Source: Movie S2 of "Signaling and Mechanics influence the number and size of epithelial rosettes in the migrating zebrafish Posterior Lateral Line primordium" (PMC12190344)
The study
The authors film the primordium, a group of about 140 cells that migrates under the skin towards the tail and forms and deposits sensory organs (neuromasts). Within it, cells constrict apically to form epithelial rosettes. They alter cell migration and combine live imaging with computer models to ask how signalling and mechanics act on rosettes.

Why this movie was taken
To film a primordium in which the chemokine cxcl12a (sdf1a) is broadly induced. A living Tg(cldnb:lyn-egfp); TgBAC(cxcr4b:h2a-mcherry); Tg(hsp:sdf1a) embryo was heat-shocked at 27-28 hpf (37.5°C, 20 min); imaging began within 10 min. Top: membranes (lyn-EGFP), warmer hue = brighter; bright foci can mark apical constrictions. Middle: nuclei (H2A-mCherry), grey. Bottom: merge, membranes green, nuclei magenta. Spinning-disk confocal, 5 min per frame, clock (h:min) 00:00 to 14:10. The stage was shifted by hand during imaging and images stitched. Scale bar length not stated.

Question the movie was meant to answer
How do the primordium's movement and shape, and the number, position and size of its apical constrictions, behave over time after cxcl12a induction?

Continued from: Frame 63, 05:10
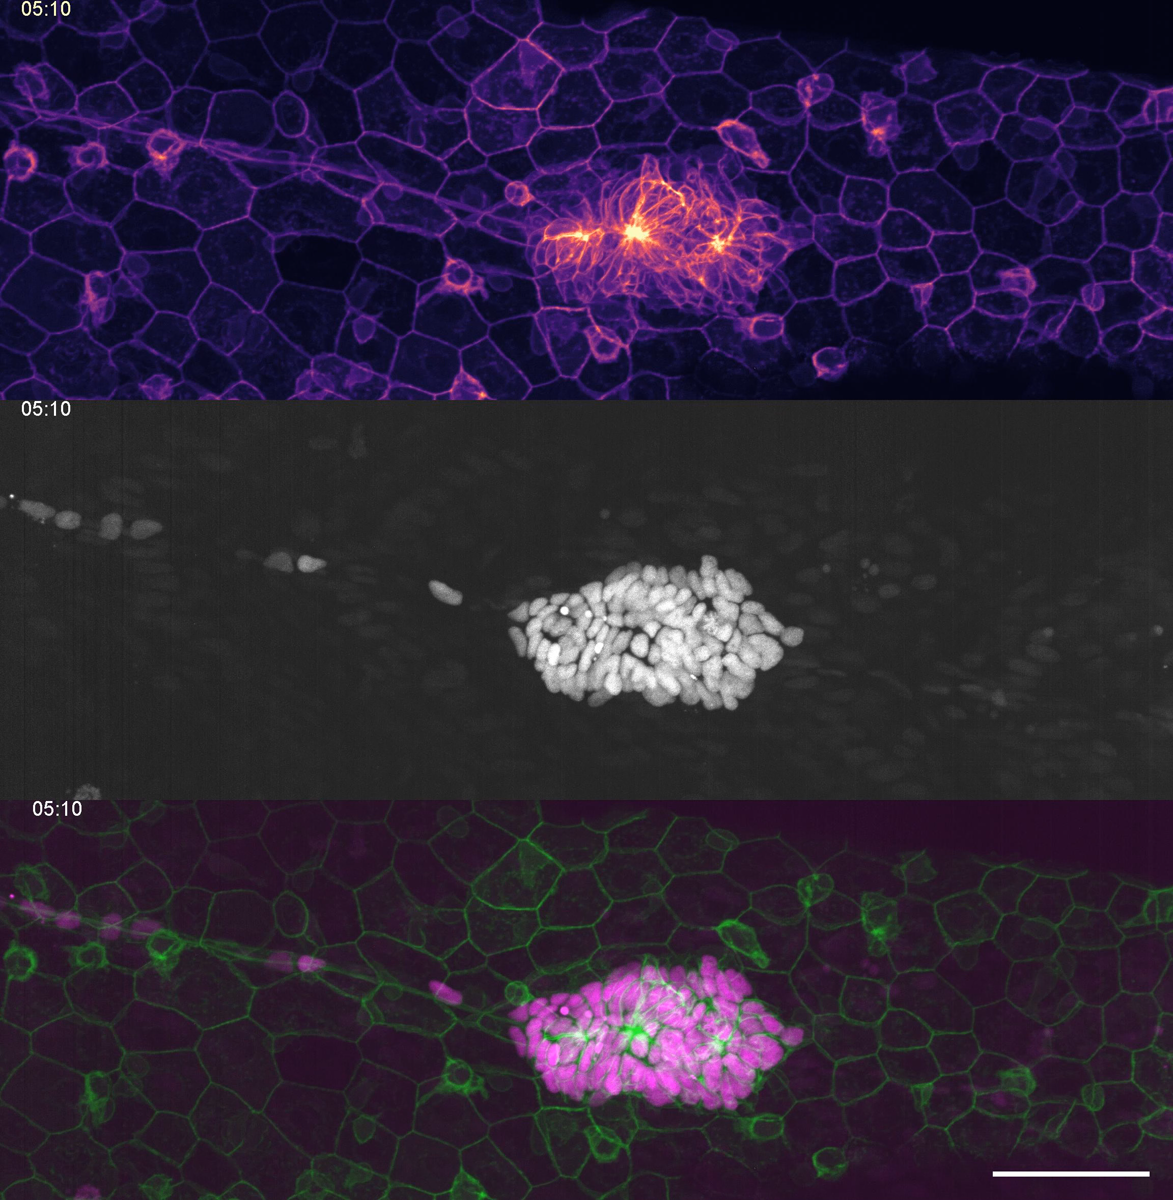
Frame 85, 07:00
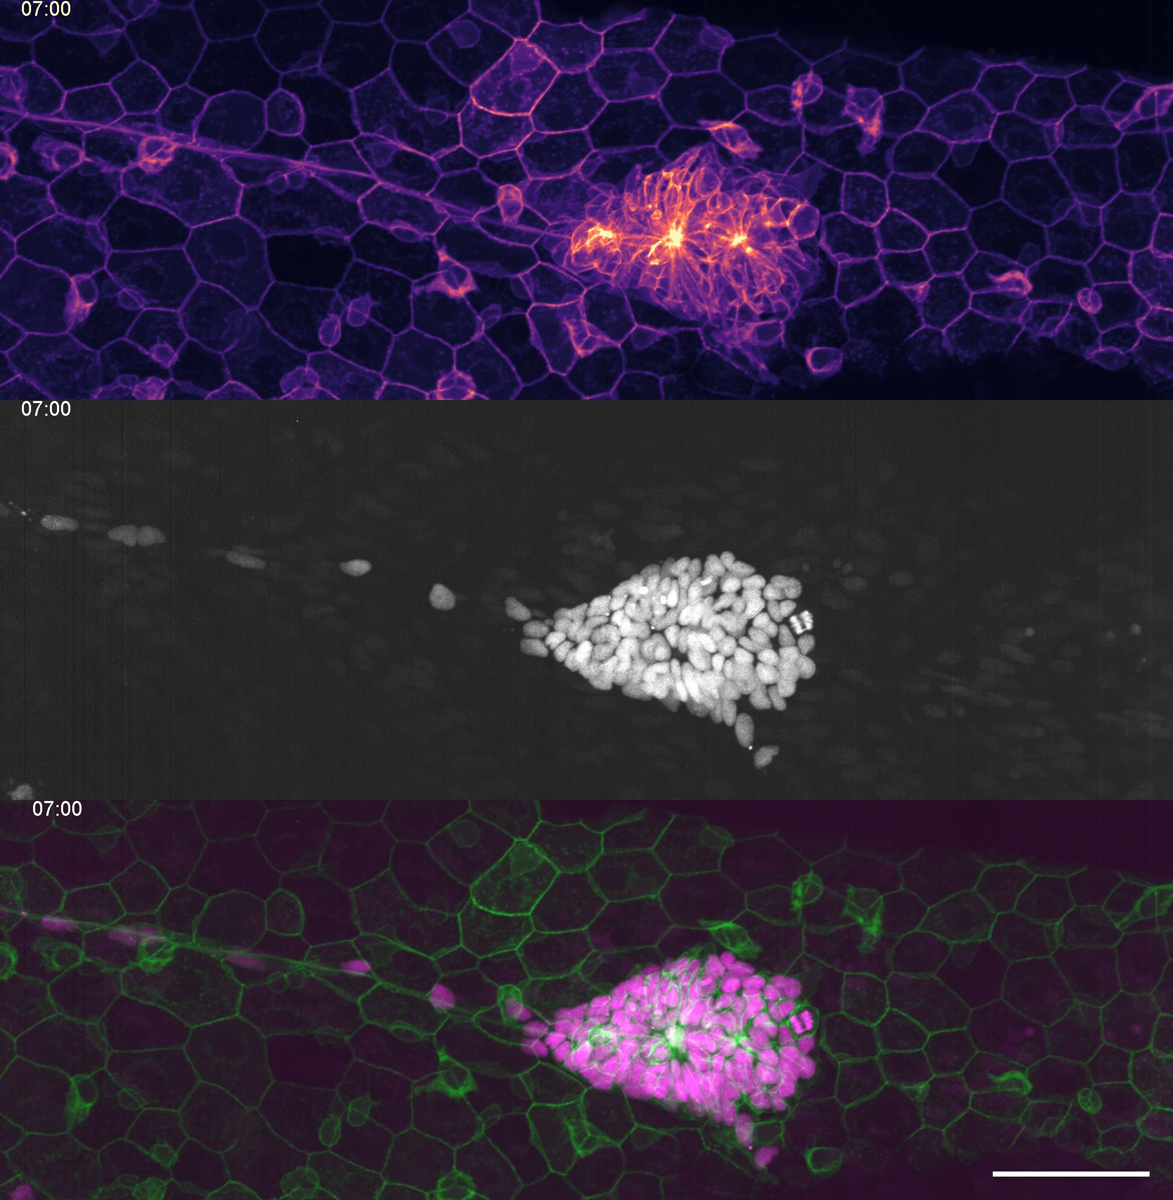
The primordium still has no sustained tailward migration, but motile cells at its front are spreading in a new direction. Its front edge gains only a little ground while the leading half widens and the rear tapers, giving a wedge. From about 05:30 the ventral front corner pushes out. A cell divides there at 06:05, and one cell, probably a daughter, then trails ventrally from the corner, away from the usual path. Poorly oriented leaders would behave this way without one dominant gradient; a remaining ventral chemokine source could also attract them. The dim, irregular nucleus just beyond it at 07:00 is not a primordium cell: it crosses from ventral tissue within about ten minutes, changing shape as it goes, and is probably a cxcr4b-expressing leukocyte. At the rear, one cell separates into the chain by 07:00.

Three apical constrictions persist despite the reshaping. The middle rosette moves tailward more than the others, nearing the front one and leaving the rear one, so the rosettes are repositioned rather than fused. The rear seam becomes a more compact, branched focus.

Further divisions, including separating chromosomes at the leading edge at 07:00, show that proliferation continues. The bright fragments near the rear rosette largely disappear, probably through clearance, but a nucleus near the dorsal margin breaks into compact balls between 06:45 and 06:55, so cells are still dying.

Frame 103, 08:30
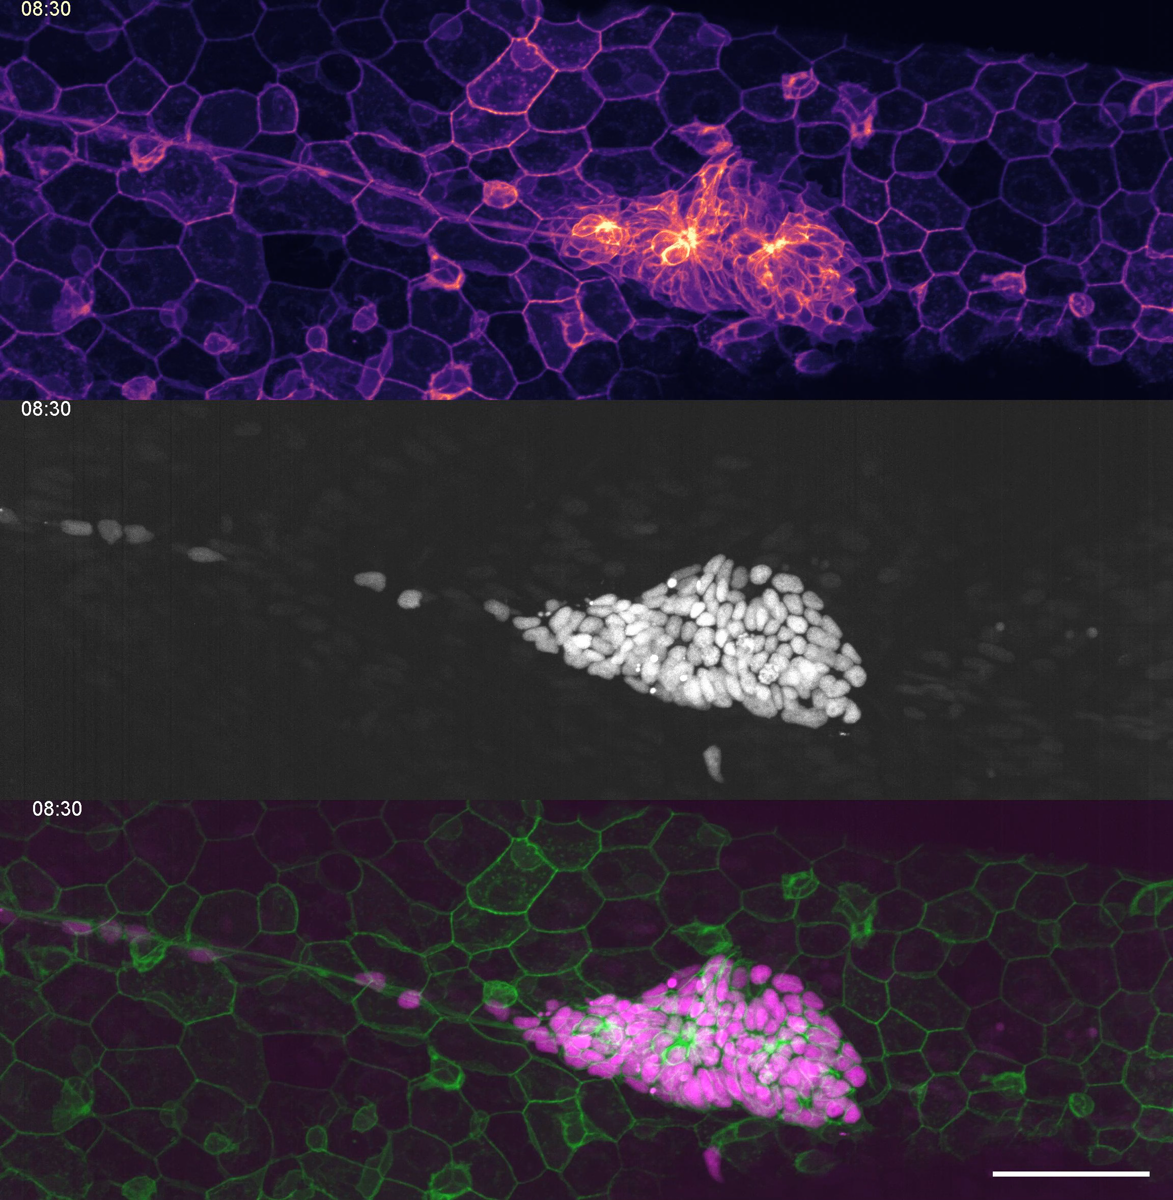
The front of the primordium is moving tailward again, mainly after about 07:45, while its rear stays nearly in place, so the group stretches. During the stall the front crept along together with the rest; now it draws away from the rear. Leaders may be regaining guidance as induced Cxcl12a falls and Ackr3b rebuilds a gradient, but without rear movement, recovery of collective migration is unproven. The front leads with its ventral corner, so its direction remains tilted. The ventral straggler that belonged to the primordium has rejoined the body by 07:15, which weakens the idea of strong ventral attraction. The probable leukocyte stays just off the ventral margin, changing shape.

Three apical constrictions persist, but the front rosette travels with the leaders and moves away from the middle one, reversing their earlier approach. Its focus brightens with cells radiating around it, while long cells stretch from the middle rosette to the dorsal margin, perhaps under tension.

Divisions continue. Compact H2A-mCherry bodies persist at the dorsal margin, and from about 08:15 more appear along the ventral margin and behind the rear, suggesting that a few cells keep dying.

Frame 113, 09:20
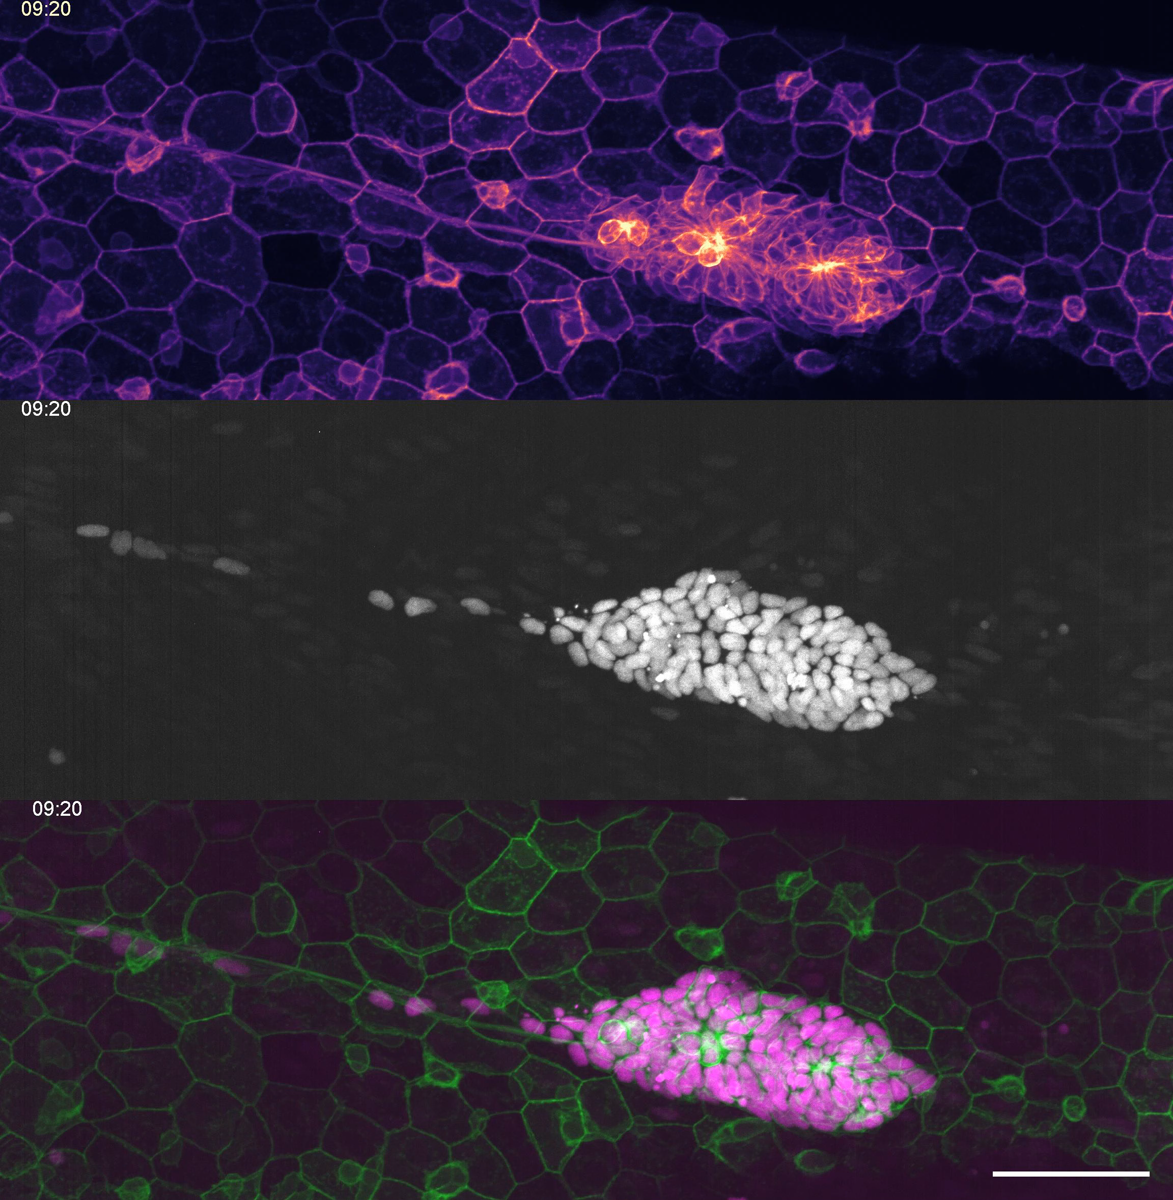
The primordium is moving tailward as a group again: the rear and its rosette, nearly stationary until 08:30, now advance with the middle and front ones relative to the skin. The front moves fastest and the rear slowest, so the cluster lengthens and narrows into a spindle. From about 08:40 a leading cell nearer the body midline pushes out and replaces the ventral corner as the tip, turning the front back toward the usual path. This strengthens the case for recovering Cxcl12a guidance, probably through ligand decay and Ackr3b-mediated removal, though neither is measured here. The shape-changing cell beside the ventral margin jumps well away within five minutes of 08:30, far faster than any primordium cell, as expected of a leukocyte.

The three apical constrictions persist but spread apart, especially the front and middle ones, and the front focus elongates along the migration axis, as traction from the leaders could cause. The long dorsal cells shorten as the dorsal bulge subsides, while one or two rear cells trail into the chain.

Cells divide beside the middle rosette and at the ventral front, and compact fragments remain ventrally, dorsally and behind the rear, so proliferation and limited death continue.

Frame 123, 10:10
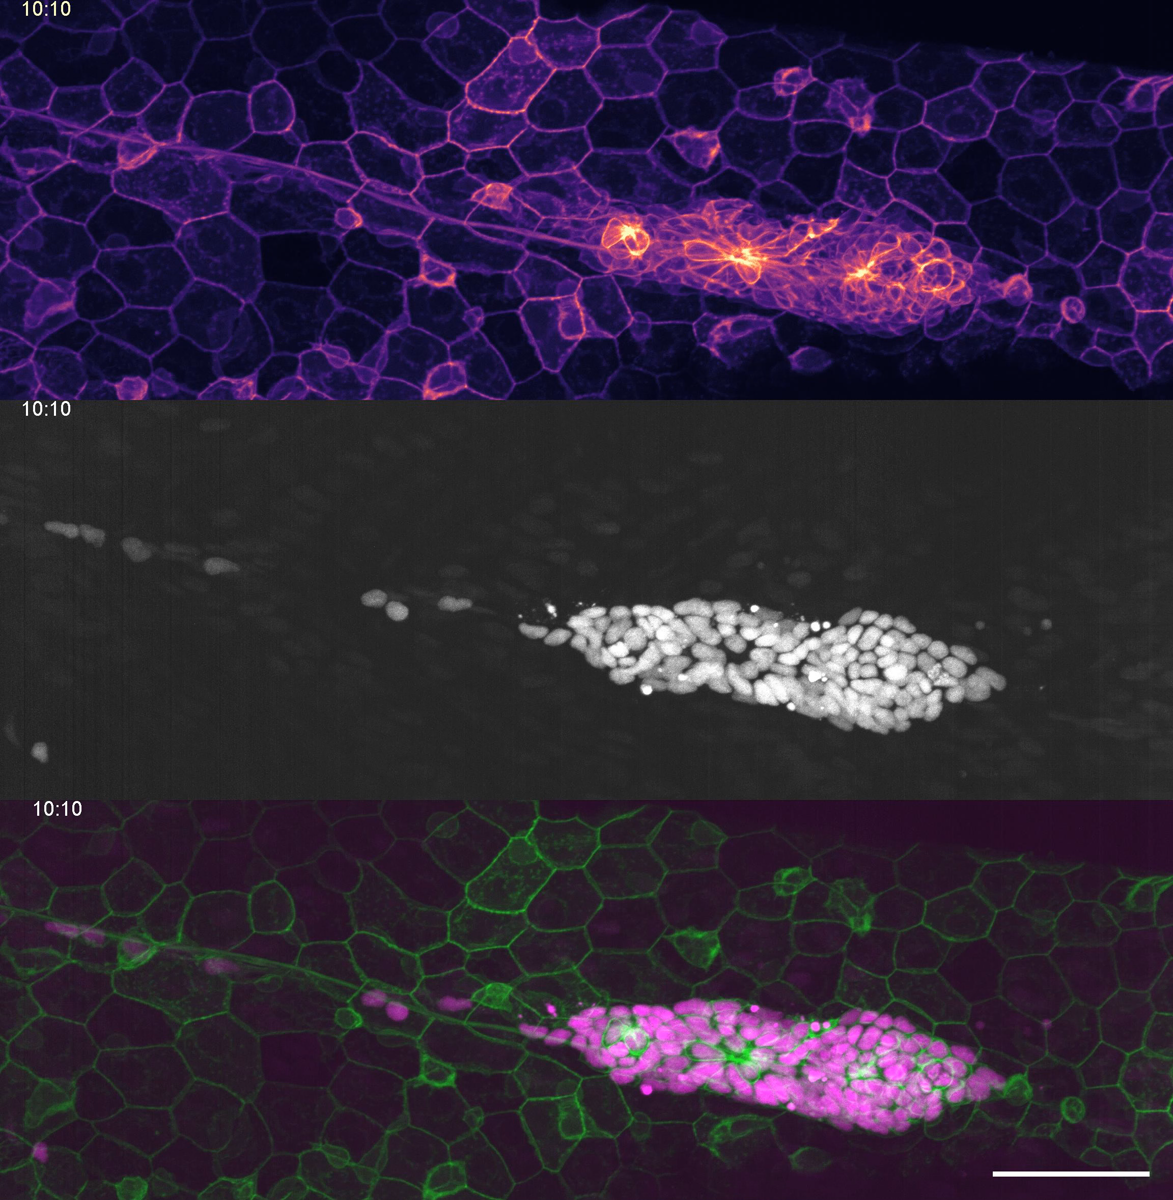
The primordium keeps moving tailward, but its rear is now being left behind. The leading tip advances until about 09:45, pauses while cells behind it fill out the front, then extends again by 10:10. The middle and front rosettes advance together, keeping their spacing, while the rear rosette nearly stops relative to the skin, so the collective rear advance noted at 09:20 was not sustained. This resembles the slowing that precedes neuromast deposition in normal embryos, although the rear rosette is still attached; lagging recovery of rear motility is another possibility.

The dorsal bulge flattens and the body narrows, with a dorsal notch between the middle and front rosettes. Cells around the middle focus stretch along the migration axis, probably under leader traction, yet all three apical constrictions hold.

Cells with clumped chromatin appear in the front part from about 09:45, one is rounded beyond the front rosette at 10:10, and another aligns its chromosomes within the rear rosette at about 10:05, so proliferation continues in moving and stationary parts alike. The compact H2A-mCherry bodies at the dorsal margin and behind the rear persist, and new ones appear in the dorsal notch from about 09:55, where cells may be dying.

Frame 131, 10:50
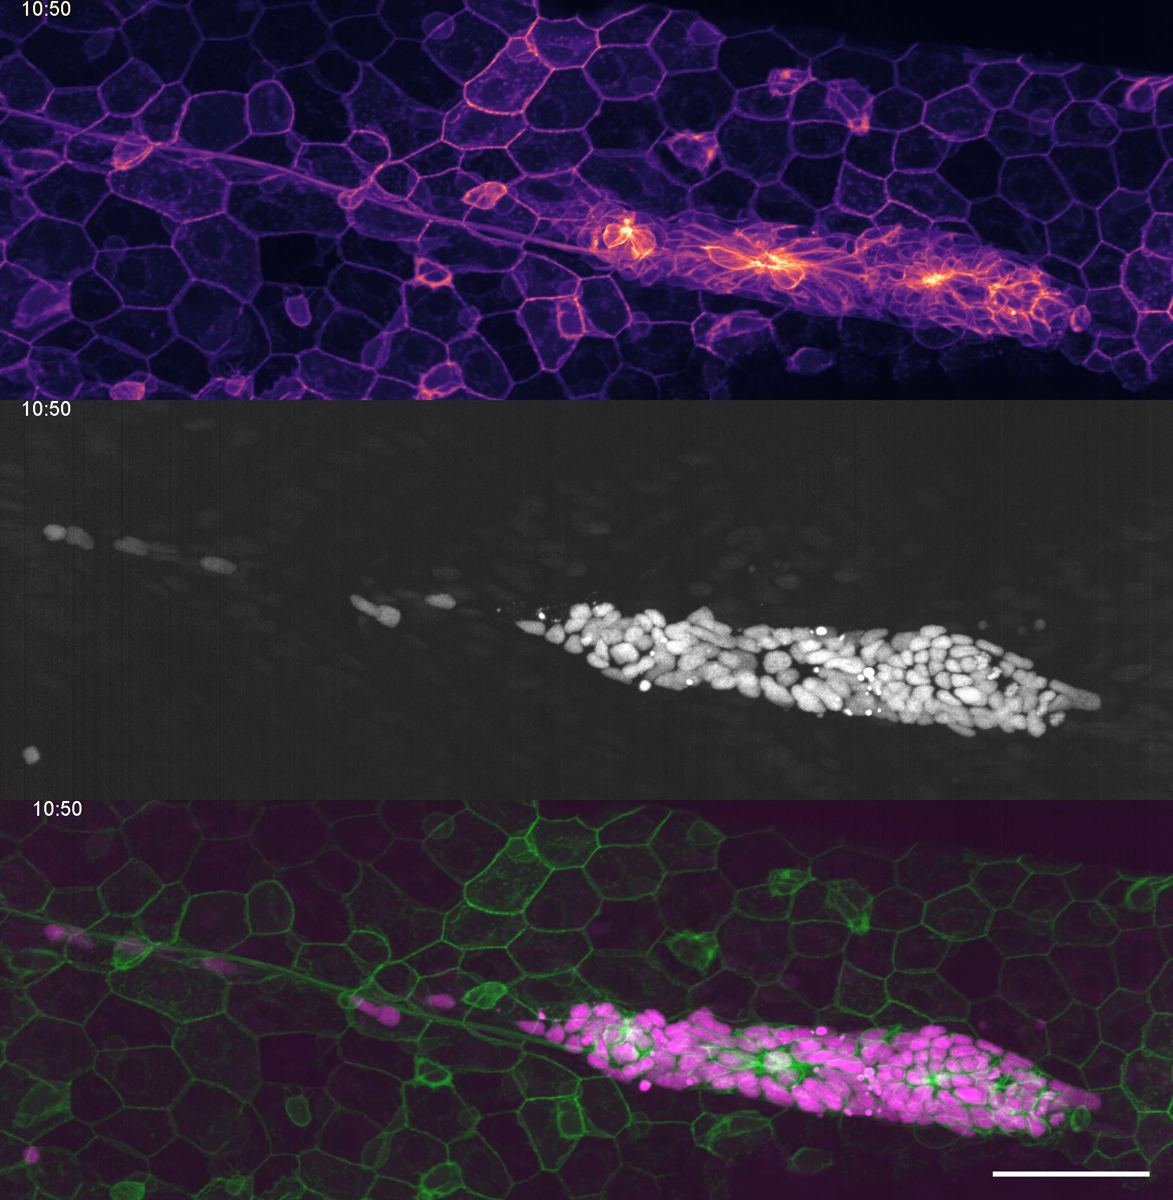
The primordium is now moving tailward steadily at its front, without the pause seen before 10:10, while its rear stays anchored and the group is drawn out. The leading tip advances most, the front rosette somewhat less and the middle rosette only about a third as far. The rear rosette hardly moves relative to the skin. The spacing the middle and front rosettes kept until 10:10 therefore opens, and the body becomes a slender spindle. Sustained leader migration fits further recovery of Cxcl12a guidance, which is not measured here. The stalled rear looks more like a proneuromast preparing for deposition, but it remains attached, and weak rear motility is still possible.

All three apical constrictions survive the stretch. Membranes around the middle focus extend along the migration axis, as pulling between moving front and stationary rear would cause.

A cell near the leading edge condenses its chromatin and probably divides by 10:45. From about 10:30, compact H2A-mCherry fragments gather between the middle and front rosettes, suggesting local cell death.

